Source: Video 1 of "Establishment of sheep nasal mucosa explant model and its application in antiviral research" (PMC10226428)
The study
The authors culture 8 mm discs of nasal mucosa from 6-month-old lambs on transwell membranes at an air-liquid interface, medium changed daily. They assess the condition of the tissue over days in culture, then use it to study pseudorabies virus infection and nasal Bacillus subtilis strains.

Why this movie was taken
It appears to be part of the basic checks on the cultured explants. At different culture times an explant was folded so that the ciliated surface faced outward, and the fold was filmed with an ordinary light microscope. There is no fluorescent marker or stain described for this filming. Single view: the tissue is the dark mass at lower right, its folded edge runs diagonally, and the pale area at upper left is outside the tissue. The file has no descriptive caption, so the culture day and treatment of this explant are not known; no clock or scale bar is visible in the frames supplied, and frame interval and scale are not given.

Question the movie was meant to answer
Is there any ciliary activity along the edge of the cultured explant, and if so, what is it like?

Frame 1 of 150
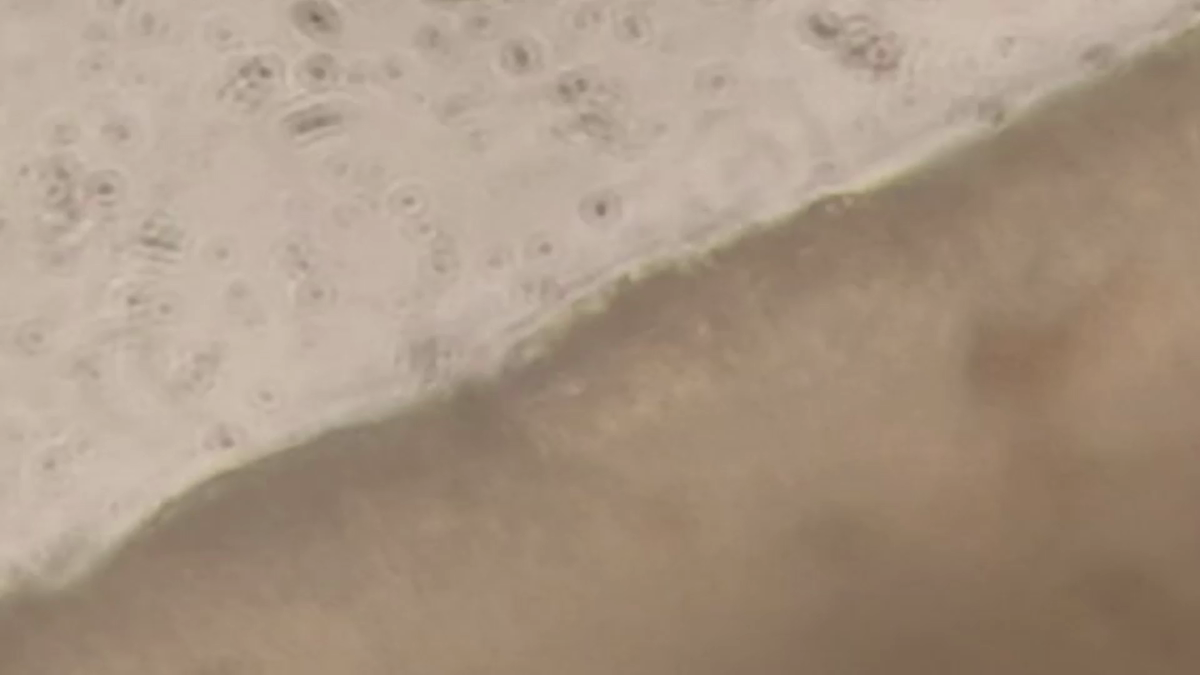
The tissue is sheep nasal mucosa, whose respiratory-type epithelium normally combines ciliated cells, mucus-secreting goblet cells and basal progenitors over a vascular, glandular lamina propria. In healthy airway, each ciliated cell carries a couple of hundred motile cilia a few micrometres long. Dynein arms slide the axoneme's microtubule doublets using ATP, bending each cilium through a power and a recovery stroke, typically around ten or more times a second. Neighbouring cilia, slightly out of phase, move mucus and trapped virus or bacteria along the surface. Folding the explant turns this apical face outward, so the movie asks whether the cultured cells still have the energy, intact axonemes and anchorage to beat.

At this moment the explant presents a continuous fold, too thick to resolve cells inside it. A thin pale fringe lines much of the border, with a finely ragged stretch near the middle; this may be the ciliary layer, but mucus or refraction at the edge could look similar. The fluid outside holds many small bodies and clumps, probably shed cells, mucus or debris, which could serve as tracers of flow. A single frame cannot show beating, so ciliary activity remains undetermined.

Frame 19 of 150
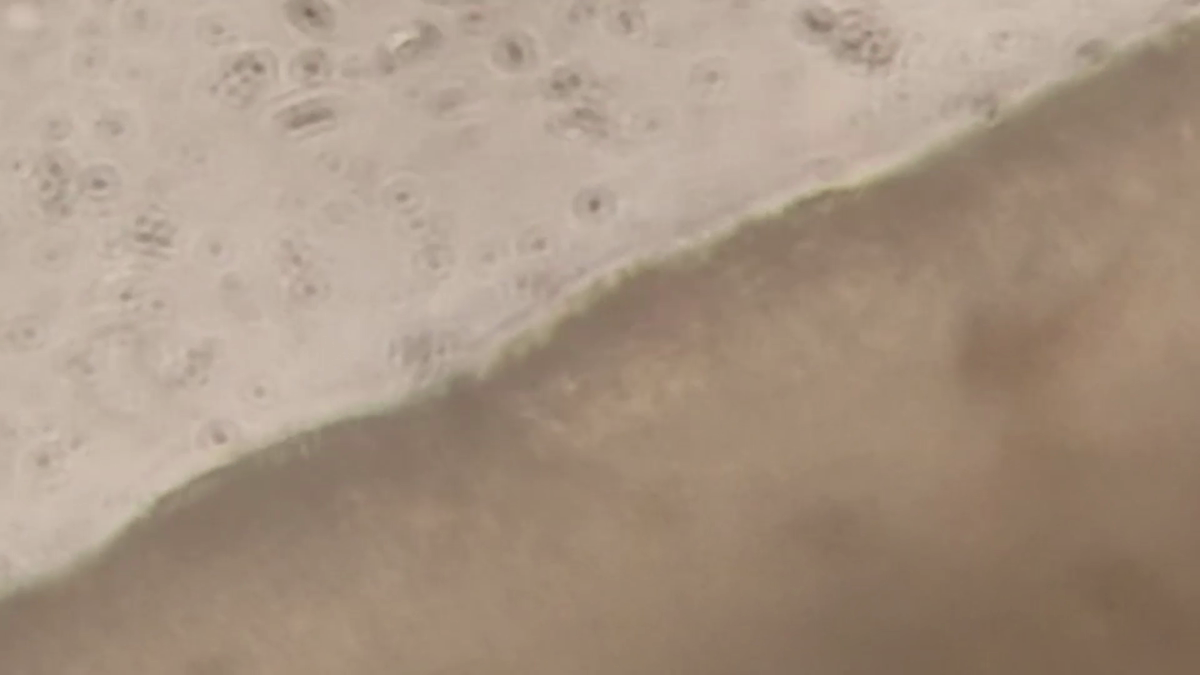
The epithelium is probably beating already, and the fluid outside it is moving steadily along the fold. The ragged apical fringe in the middle of the border does not just flicker: from one frame to the next its fine teeth step along the surface in the same direction, toward the small clump that sits beside the active stretch, in almost every step. The tissue just beneath shows no such drift of pattern. A ripple passing over a stationary border is what neighbouring groups of cilia produce when each beats slightly later than the next. Single cilia are not resolved, so this is the pattern of many, not the stroke of one.

Bodies in the fluid travel the opposite way. A faint, rounded body just off the epithelium moves from near the middle of the border and leaves within about 15 frames; a second, much farther out, keeps pace with it, and the fuzzy clump at the far end of the fold slides along the border as well. Most other bodies keep their places relative to one another, so stage movement cannot explain this; they are probably settled or stuck, which corrects my suggestion that all would serve as tracers. Coordinated power strokes would produce such one-way transport, but bulk flow left by folding or convection remains possible. The travellers may be shed cells or mucus globules.

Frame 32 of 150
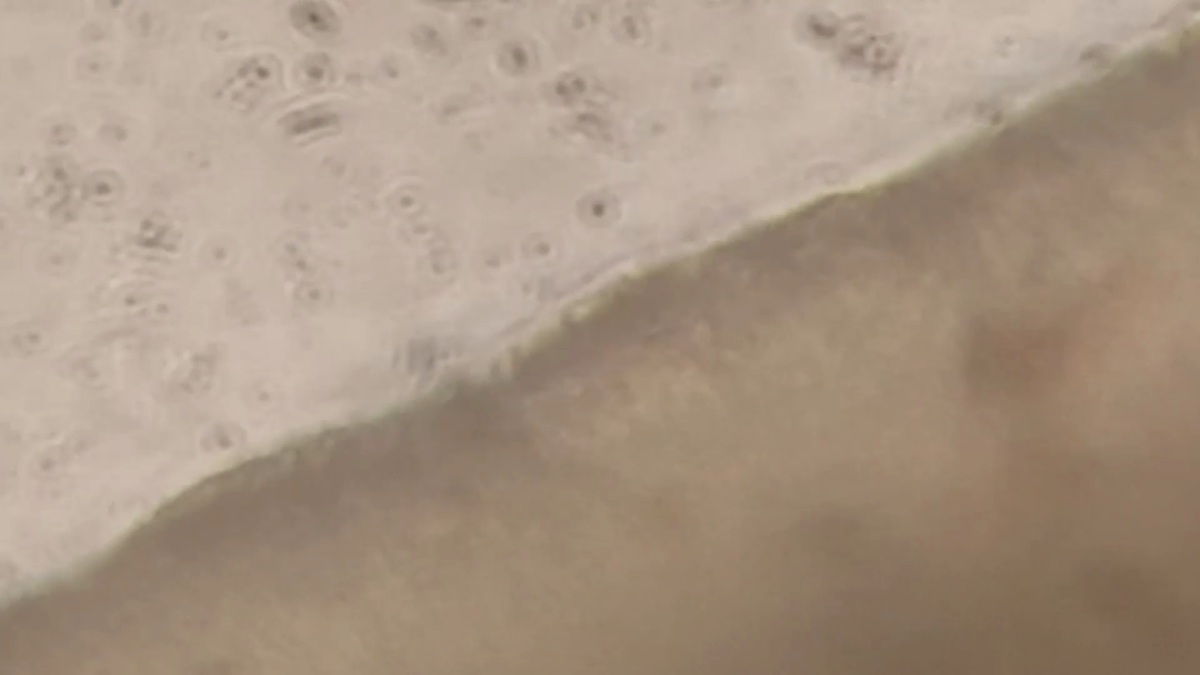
The epithelium's apical edge is rippling, which makes beating cilia the most likely reading. Along the ragged middle stretch, small tooth-like projections sharpen, blur into a smooth band and re-form in different places within a few frames, while the clump and round bodies beside them hold position. In most steps the teeth again shift toward the clump, and the thinner fringe on the flank away from the clump does the same, more faintly. Focus or compression flicker could contribute, but neither would move a pattern along the surface in one direction. The projections are probably groups of cilia, or mucus they are pushing, rather than single axonemes.

Farther out, an elongated body that has been crossing the fluid since the start leaves by about frame 25, and at least two fainter ones follow it along the fold in the same direction. Fluid is therefore still moving well beyond the reach of the cilia. Ciliary pumping can drag such distant fluid, but residual bulk flow could do the same.

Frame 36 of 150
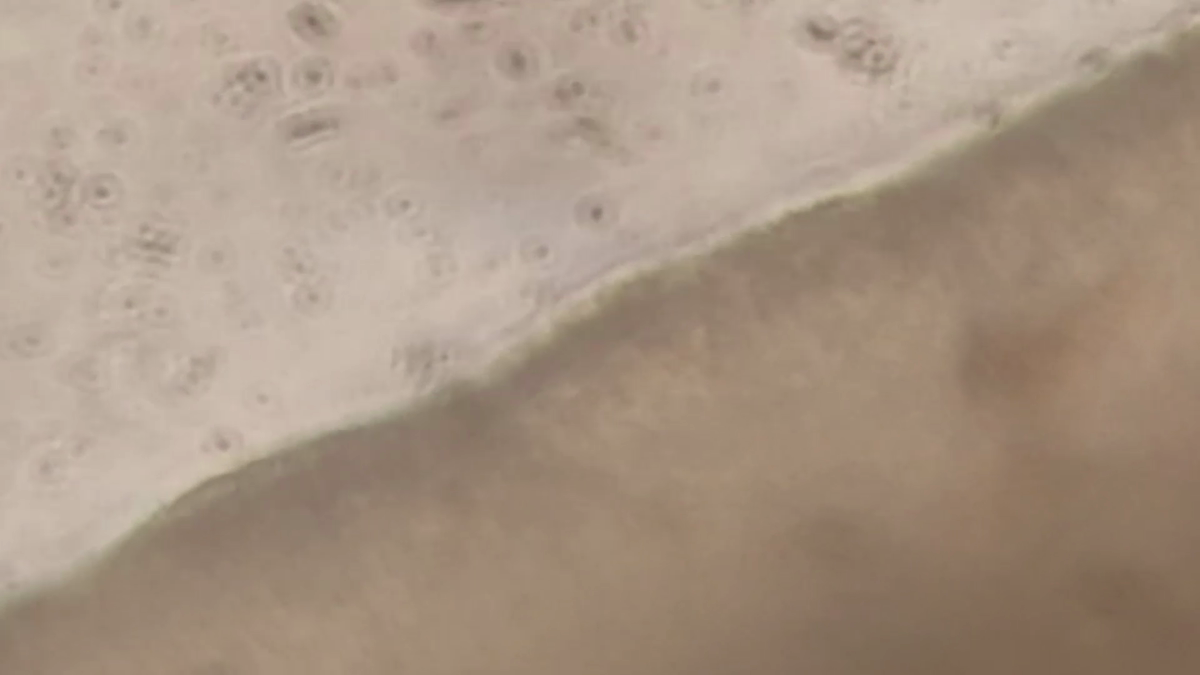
The epithelium along the middle of the fold keeps reworking its apical fringe, which supports cilia that are still beating. The tooth-like projections soften, stand out again and are smoothed once more by the current frame, without the tissue border shifting, and in each of the four steps the pattern moves on toward the clump. The thinner fringe on the flank away from the clump steps the same way each time. A repeated shift in one direction suggests a ripple of slightly delayed strokes rather than random change. The current frame is softer overall, so part of this last smoothing may be compression.

The clump just beside the active stretch stays put, as do most bodies farther out, so its stillness does not argue against beating; it is probably anchored by mucus or stuck to the surface. Between the settled bodies, faint out-of-focus bodies still glide along the fold away from the clump, so the current has not stopped. On the flank beyond the clump no direction can be read; its cilia could be sparse, inactive or out of focus.

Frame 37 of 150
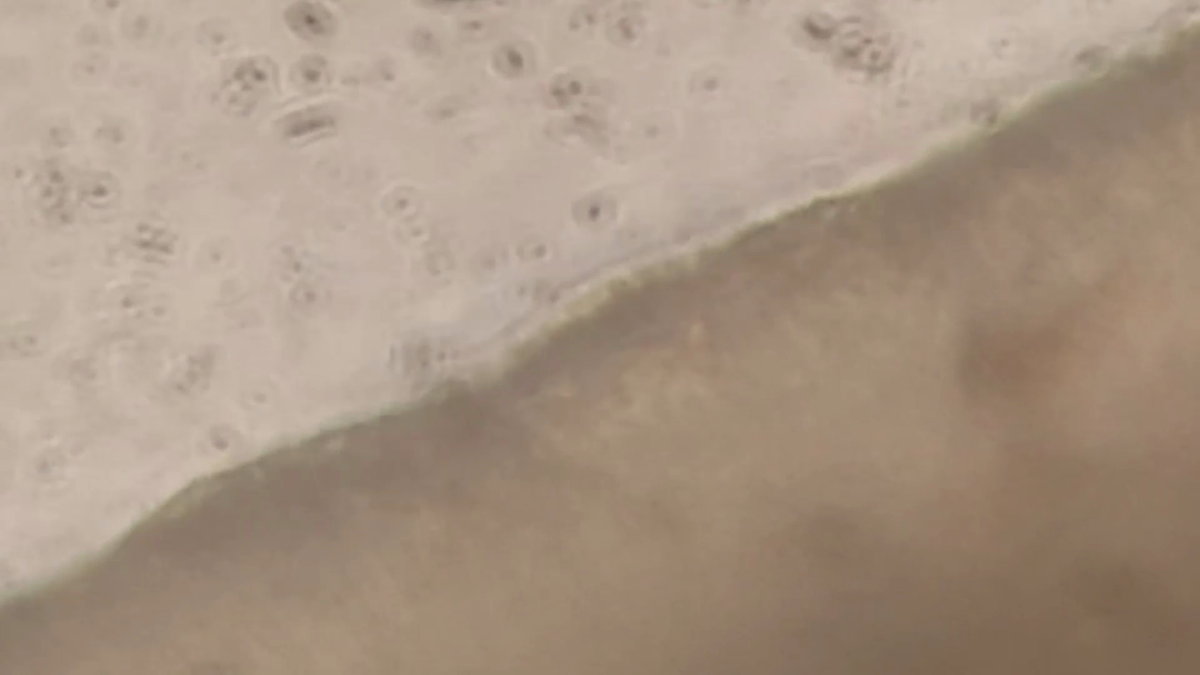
The epithelium takes one small step in this interval: the fine unevenness along the middle of its apical fringe shifts slightly toward the clump, as it has in most earlier frames, while the fringe keeps its course and the clump stays anchored. The teeth do not change height or spacing more than stationary bodies out in the fluid, several of which regain crisp outlines here. Those bodies have no cilia, so this shared change is most likely image compression being refreshed. It limits one kind of evidence: softening and sharpening of teeth should not by itself be read as bending and recovery. A shift of the pattern along the surface is the better sign, although one step is weak evidence on its own.

The fluid is still flowing: a faint, dark, out-of-focus body far from the tissue moves on along the fold, away from the clump, between settled bodies that do not. The smears that fade as the image clears are a different matter and show no path. The settled bodies and tissue border shift together only very slightly, which fits slight movement of the whole view rather than ciliary pumping.

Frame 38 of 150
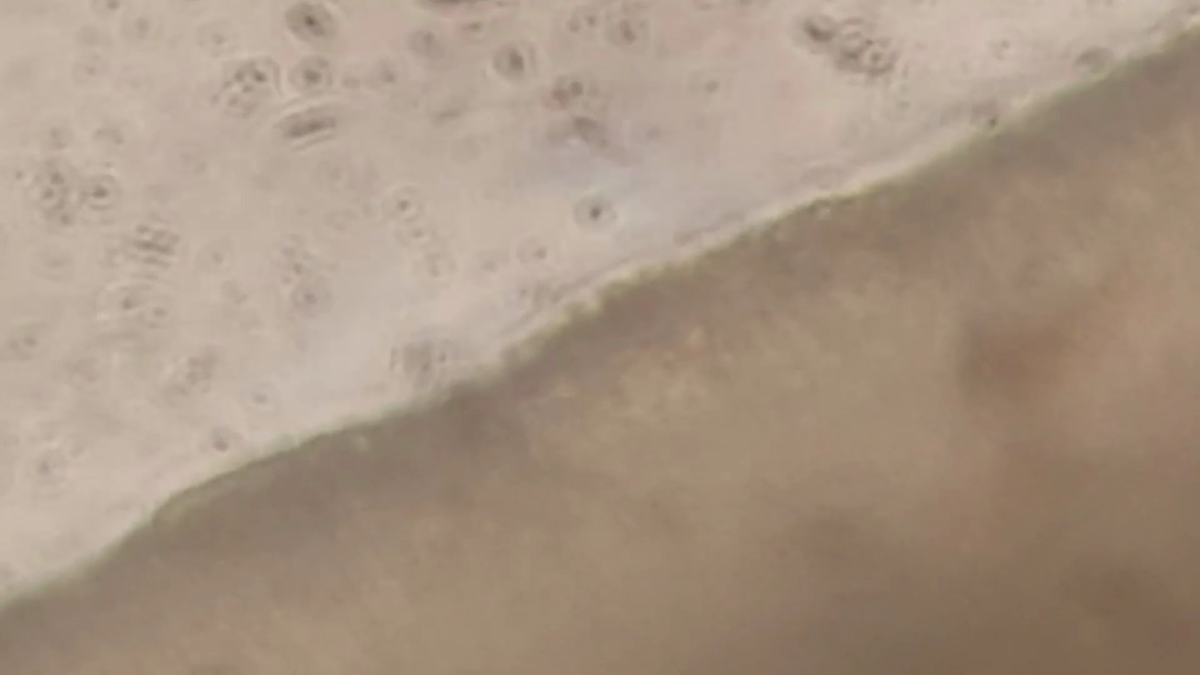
The epithelium reshapes its apical fringe along the middle of the fold in this single step: the fine, fairly even serration gives way to a few coarser teeth separated by notches, and the pattern moves on toward the anchored clump, while the tissue border stays put. Small bodies in the fluid become fainter over the same step, so a general sharpening of the image cannot explain the clearer teeth. Uneven compression could still contribute, but it would not be expected to carry the pattern the same way twice running. Neighbouring groups of cilia caught at different points of their stroke would probably produce such a moving pattern; one step gives no beat rate.

A diffuse haze also appears in the fluid above the fringe. It has no trackable edge and is probably a video effect rather than mucus. The faint dark body far from the tissue, by contrast, glides another step along the fold past settled bodies, so the one-way current continues, with its driver still open.

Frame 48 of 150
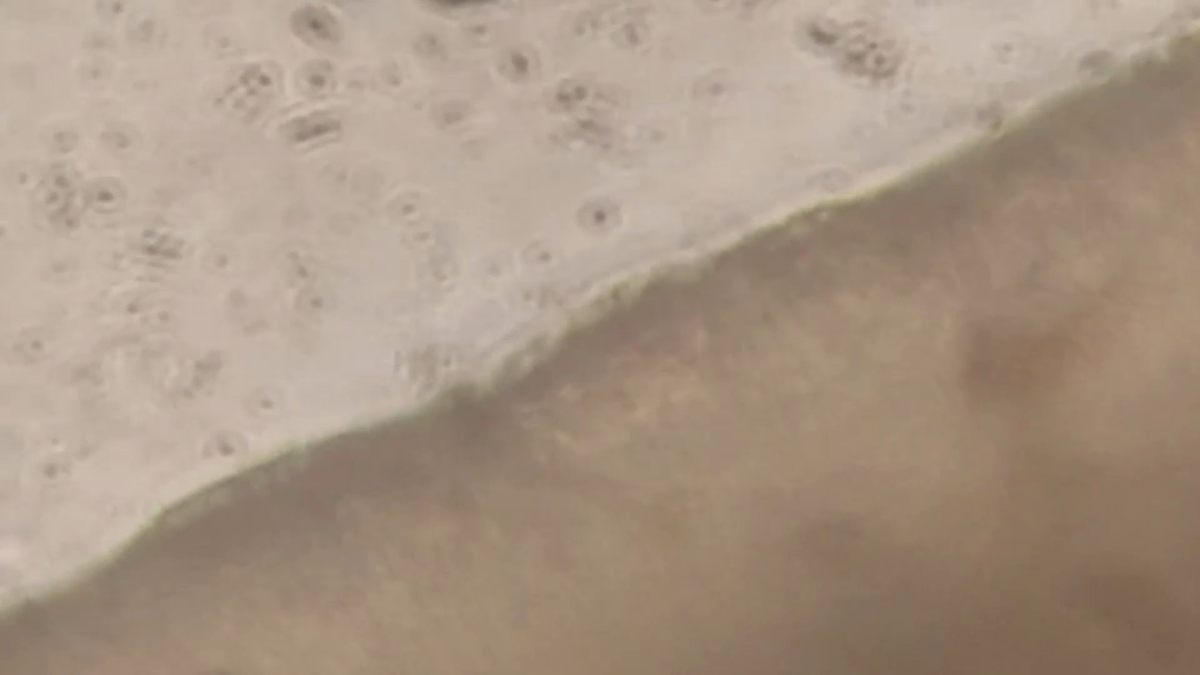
The epithelium now ripples over more of the fold than I had recognised. Along the middle, coarse teeth give way to fine serration, blunter lobes and deep notches in turn, and in most steps the pattern travels toward the anchored clump. On the smoother flank beyond the clump, low, broad swellings of the border run the same way in every step, spaced wider than the teeth of the middle and returning about every four to five frames. The clump and settled bodies, and the tissue just under the border, do not share this motion, so movement of the view, focus or compression is an unlikely cause. Bands of cilia beating slightly out of phase, a metachronal wave, probably explain both patterns; the flank may look quieter because its cilia are seen less favourably.

The ripple runs against the current. Faint, out-of-focus bodies still drift along the fold away from the clump during this interval, so fluid transport continues. A wave running against the effective stroke is called antiplectic, but if the video samples the beat too slowly the apparent direction of the ripple could be reversed.

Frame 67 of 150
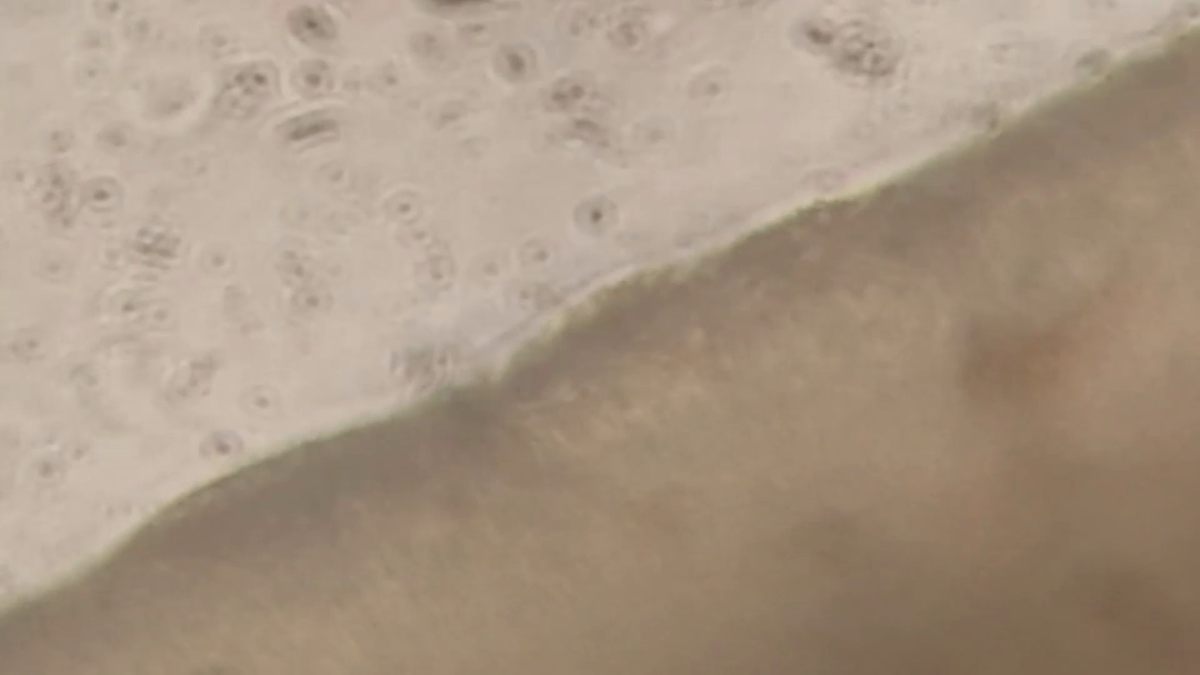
Fluid beyond the explant is still flowing, as a working ciliated epithelium could produce. A pale, ring-like body, out of focus and so probably floating at another depth, enters far from the tissue by frame 57. It glides roughly parallel to the fold through frame 67 at a steady pace, a little under 2% of the field's width per frame. It passes settled bodies without displacing them, which rules out movement of the whole view. It could be a shed, swollen cell, a mucus globule or a bubble. A fainter body slides close along the flank toward the clump between about 48 and 63, in the same direction and at a similar or slightly higher speed.

The ring-like body lies far beyond the reach of cilia, but their power strokes can drag distant fluid through viscosity. Momentum left from folding should fade quickly in a thin fluid layer, so continuing flow favours a sustained driver; convection or slow drainage could still supply it.

Along the middle of the fold, the ripple in the apical fringe keeps running toward the anchored clump, against this flow, in most steps. Coordinated beating remains likely, but its link to the distant flow is unproven.

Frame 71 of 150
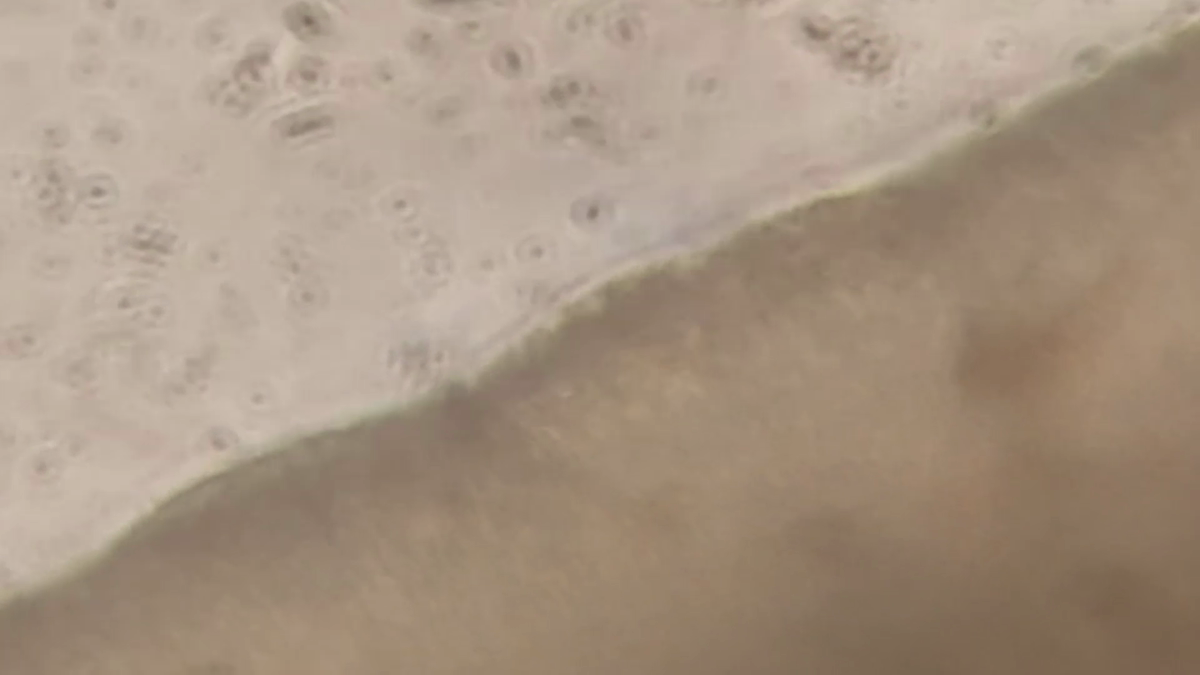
The epithelium keeps reshaping its apical fringe in place, consistent with cilia still beating along the middle of the fold. The fine teeth become coarser and more deeply notched, soften into a flatter band, then re-form as separate teeth, most clearly at the end nearest the anchored clump. Settled bodies shift only slightly with the whole view. Over these few frames the changes do not travel consistently along the fringe, so the ripple seen earlier is briefly unreadable here.

A thin, faint line also runs parallel to the fold just outside the teeth, with a paler strip between them. It could be a mucus strand or sheet held near the ciliary tips, or the outer envelope of blurred, moving cilia; an optical edge effect is also possible. By the current frame, a diffuse haze lies beyond this stretch, but without a path to follow it is not evidence of transport.

The ring-like body is harder to make out as it passes settled clumps, yet it keeps its pace and its distance from the fold. The current is therefore steady, not a brief push.

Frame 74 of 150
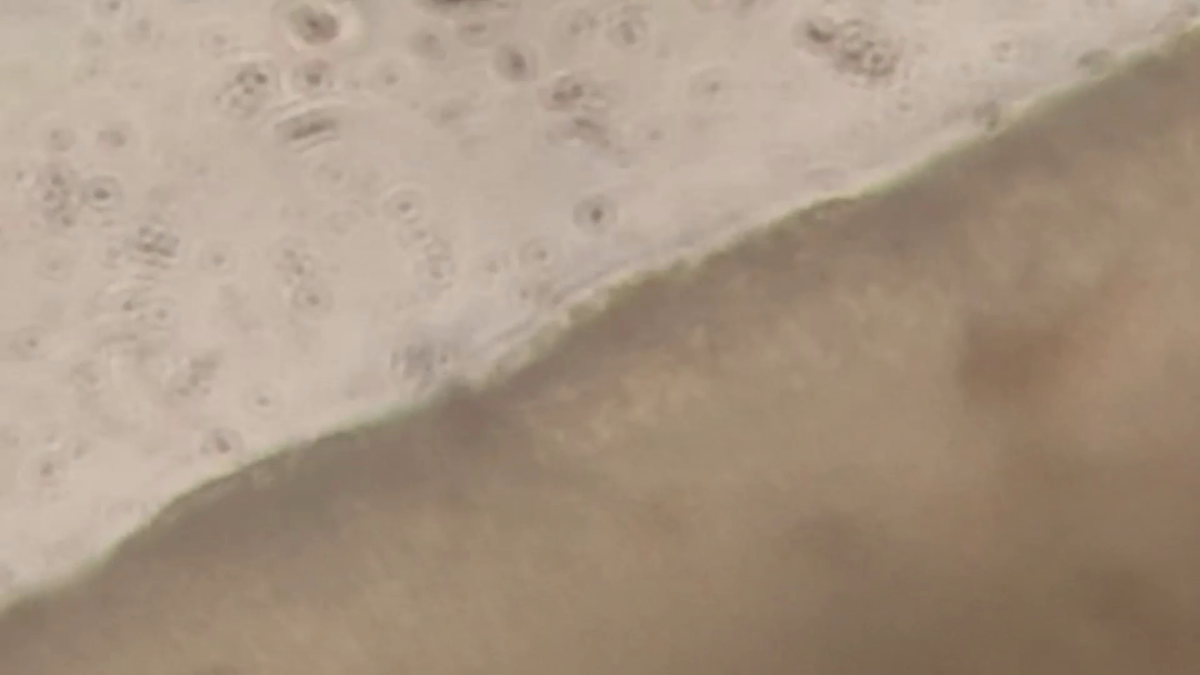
The epithelium keeps its apical fringe in motion along the middle of the fold, where cilia are probably still beating. The teeth nearest the anchored clump merge into broader lobes with fewer notches, then break up into a finer, more streaked edge by the current frame, while the clump and settled bodies shift only slightly with the whole view. Through these three steps the pattern again moves toward the clump.

The faint line just outside the teeth changes too: it is broken at first, weakens near the clump, then returns as a clearer, partly doubled streak. A fixed optical halo would be expected to change less, so this favours moving cilia tips, or mucus lifted and dropped by them, though uneven compression could contribute.

The diffuse haze appears far out in the fluid and fades one frame later without a traceable path, which makes a video effect more likely than drifting mucus. Real transport is carried by the ring-like body, which continues along the fold far from the tissue at its earlier speed, opposite to the ripple.

